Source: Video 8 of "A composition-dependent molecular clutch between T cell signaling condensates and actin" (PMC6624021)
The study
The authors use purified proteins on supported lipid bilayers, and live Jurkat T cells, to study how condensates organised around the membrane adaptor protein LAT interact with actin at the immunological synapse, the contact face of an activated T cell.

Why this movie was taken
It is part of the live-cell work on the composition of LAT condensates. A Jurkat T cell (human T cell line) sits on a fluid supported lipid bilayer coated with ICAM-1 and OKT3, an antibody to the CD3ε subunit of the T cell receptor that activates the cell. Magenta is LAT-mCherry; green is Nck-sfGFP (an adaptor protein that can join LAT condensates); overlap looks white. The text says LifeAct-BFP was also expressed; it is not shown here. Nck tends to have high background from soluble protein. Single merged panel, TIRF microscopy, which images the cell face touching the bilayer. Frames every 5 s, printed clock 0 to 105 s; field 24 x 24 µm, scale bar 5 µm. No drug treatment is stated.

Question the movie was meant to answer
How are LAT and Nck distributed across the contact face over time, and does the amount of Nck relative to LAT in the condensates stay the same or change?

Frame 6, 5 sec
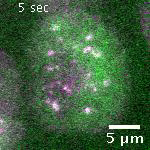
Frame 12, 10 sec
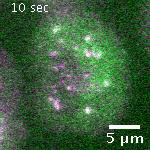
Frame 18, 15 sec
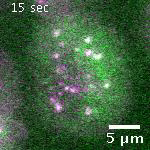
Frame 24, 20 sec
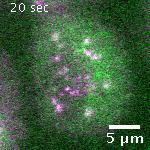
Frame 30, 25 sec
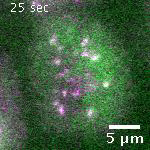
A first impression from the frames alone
Two condensates born about 30 s apart in the same file may repeat one programme: Nck-rich at birth, mixed in transit, LAT-only late. Seen: both condensates first stand out near the edge as Nck-rich spots (about 5 s and 35 s). The older one is mixed at 65-75 s and has almost no Nck by 95-100 s while its LAT persists. At 100-105 s the younger one lies just behind it and is still mixed, as the older was when it was of similar age and at a similar place. Two neighbours with different Nck in the same frame argue against focus loss or bleaching of the whole contact as the only cause of the fall. Inference: Nck leaves on a schedule set by condensate age or by a narrow zone, perhaps as SLP-76 is dephosphorylated. Age and position are still confounded, there are only two condensates, and 5 s swings are near the noise.

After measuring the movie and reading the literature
Older signalling cluster loses Nck before younger neighbour
In one pair of neighbouring signalling clusters in one T cell, the older had almost no Nck near the end of the movie while the younger kept some, but the two do not follow one clear timetable and the paper already shows this Nck loss.

The test that would settle this, stopping inward flow so age and place separate, cannot be run here. The one that could be run, neighbour pairs in another untreated-like cell, did not support the claim: the younger had more Nck in 1 of 3 pairs in Video 11.

LAT condensates form near the edge of the T cell contact and are carried inward. The reader proposed that two neighbours, born about 30 s apart, run one programme. In this one pair, in one cell, both inward tracks are real (kymograph), though the younger is faint and its link uncertain at 75-85 s.

The late gap is real. At 95-100 s the older has Nck/LAT 0.16 and the younger 0.63, a difference of 0.48 [0.15,0.82], significant in 3 of 3 aperture sizes. No other near pair in this movie differs that much (0 of 20, by a tracker that favours Nck-positive spots). Nck around the older spot rises then, so focus loss or bleaching of the whole contact is unlikely to be the only cause. But the gap rests on two images; over all 15 shared images the younger is higher in 9. It is lower at 85-90 s and almost equal at 105 s, when the older's LAT has also collapsed.

The rest is weaker. Neither newborn is shown to carry excess Nck (0 of 2): the green look is background. The younger dips to 0.46 at 25-40 s of age, below the older at that age (-0.28 [-0.51,-0.06]), and the older dips and recovers at 55-60 s. Matched place and age 60-75 s are compatible but loose. Several radial tracks stay flat, and no alignment is clearly sharper.

Across near pairs, the younger has more Nck in 7 of 8 here but 53 of 88 under SMIFH2, with similar small medians (+0.09, +0.08), so this bias is not specific to the normal loss. As a control, Grb2/LAT fell clearly in 2 of 12 moving tracks.

The source paper covers the core. Fig. 4E appears to be this older condensate. It plots 125 condensates by radius and by time, favours position without excluding time, checks bleaching, tests formins and suggests SLP-76 dephosphorylation. Nck also leaves faster than Grb2 on coverslip-bound anti-CD3.

My reading: two staggered samples of a known loss. The cause is untested here.

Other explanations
1. Fixed age clock as main cause, about 0.1. For: compatible values at age 60-75 s; NCK leaves faster than Grb2 on coverslip-bound anti-CD3 (PMC6336795); 7 of 8 near pairs here. Against: unequal at age 25-40 s; 1 of 3 pairs in Video 11; the same small bias under SMIFH2 (53 of 88).
2. Focus loss or bleaching of the whole contact as sole cause, about 0.1. For: Nck in a fixed top window falls from 174 to about 126-134; both condensates dip at nearby times, 55-60 and 60-70 s. Against: the late gap between spots 7-9 pixels apart, and ring Nck around the older rising from 104 to 128 as its excess vanishes.
3. Crowding and spot break-up lowering or mixing the last values, about 0.4 as a contributor. For: LAT of the older collapses at 100-105 s; gaps this large occur in 21 of 126 near pairs in Video 12. Against: LAT is strong at 95 s; 0 of 20 near pairs in Video 8.
4. 'Nck-rich newborn' is background colour, about 0.85 (2 of 2 condensates).

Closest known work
Nearest: PMC6624021 (source, opened in part): same cell, same loss, 125 condensates aligned by radius and by time. Left as new: only one paired comparison of two neighbours, which adds no separation of age from place. PMC6336795 (opened): SLP-76-bound NCK decays faster than Grb2 on coverslip-bound anti-CD3; differs in substrate and in not following inward transport. PMC7870797 (review, opened): fast and slow dissociation, candidate causes including dephosphorylation and actin pulling. PMC4355629 (abstract only): WASP actin foci. Lasserre 2011 was not found in the search, so not read.

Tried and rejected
Needed tests: (a) age v place v clock in many tracks: run, no alignment clearly sharper (radius 0.66 to 0.55; age 0.65 to 0.67 with a low of 0.50; clock 0.65 to 0.54-0.61). (b) Neighbour pairs in other movies: run, not repeated. (c) How unusual the late gap is: run, rare in Video 8 (0 of 20 near pairs), present in Video 12 (21 of 126). (d) Grb2 control: run, 2 of 12 fell. (e) Pausing flow, and raw two-channel data: cannot be run here.
Limits: pairs share tracks and are not independent; 'birth' is first detection; the tracker favours Nck-positive spots, has a rough centre and edge, kept only the first 10 images of the older condensate and did not keep the younger whole, so those two rely on hand-guided tracks. Video 12's track list was cut. The automatic method therefore does not recover the visible late loss, and its flat results are not evidence of absence. Raw colour ratio was rejected because it follows background.

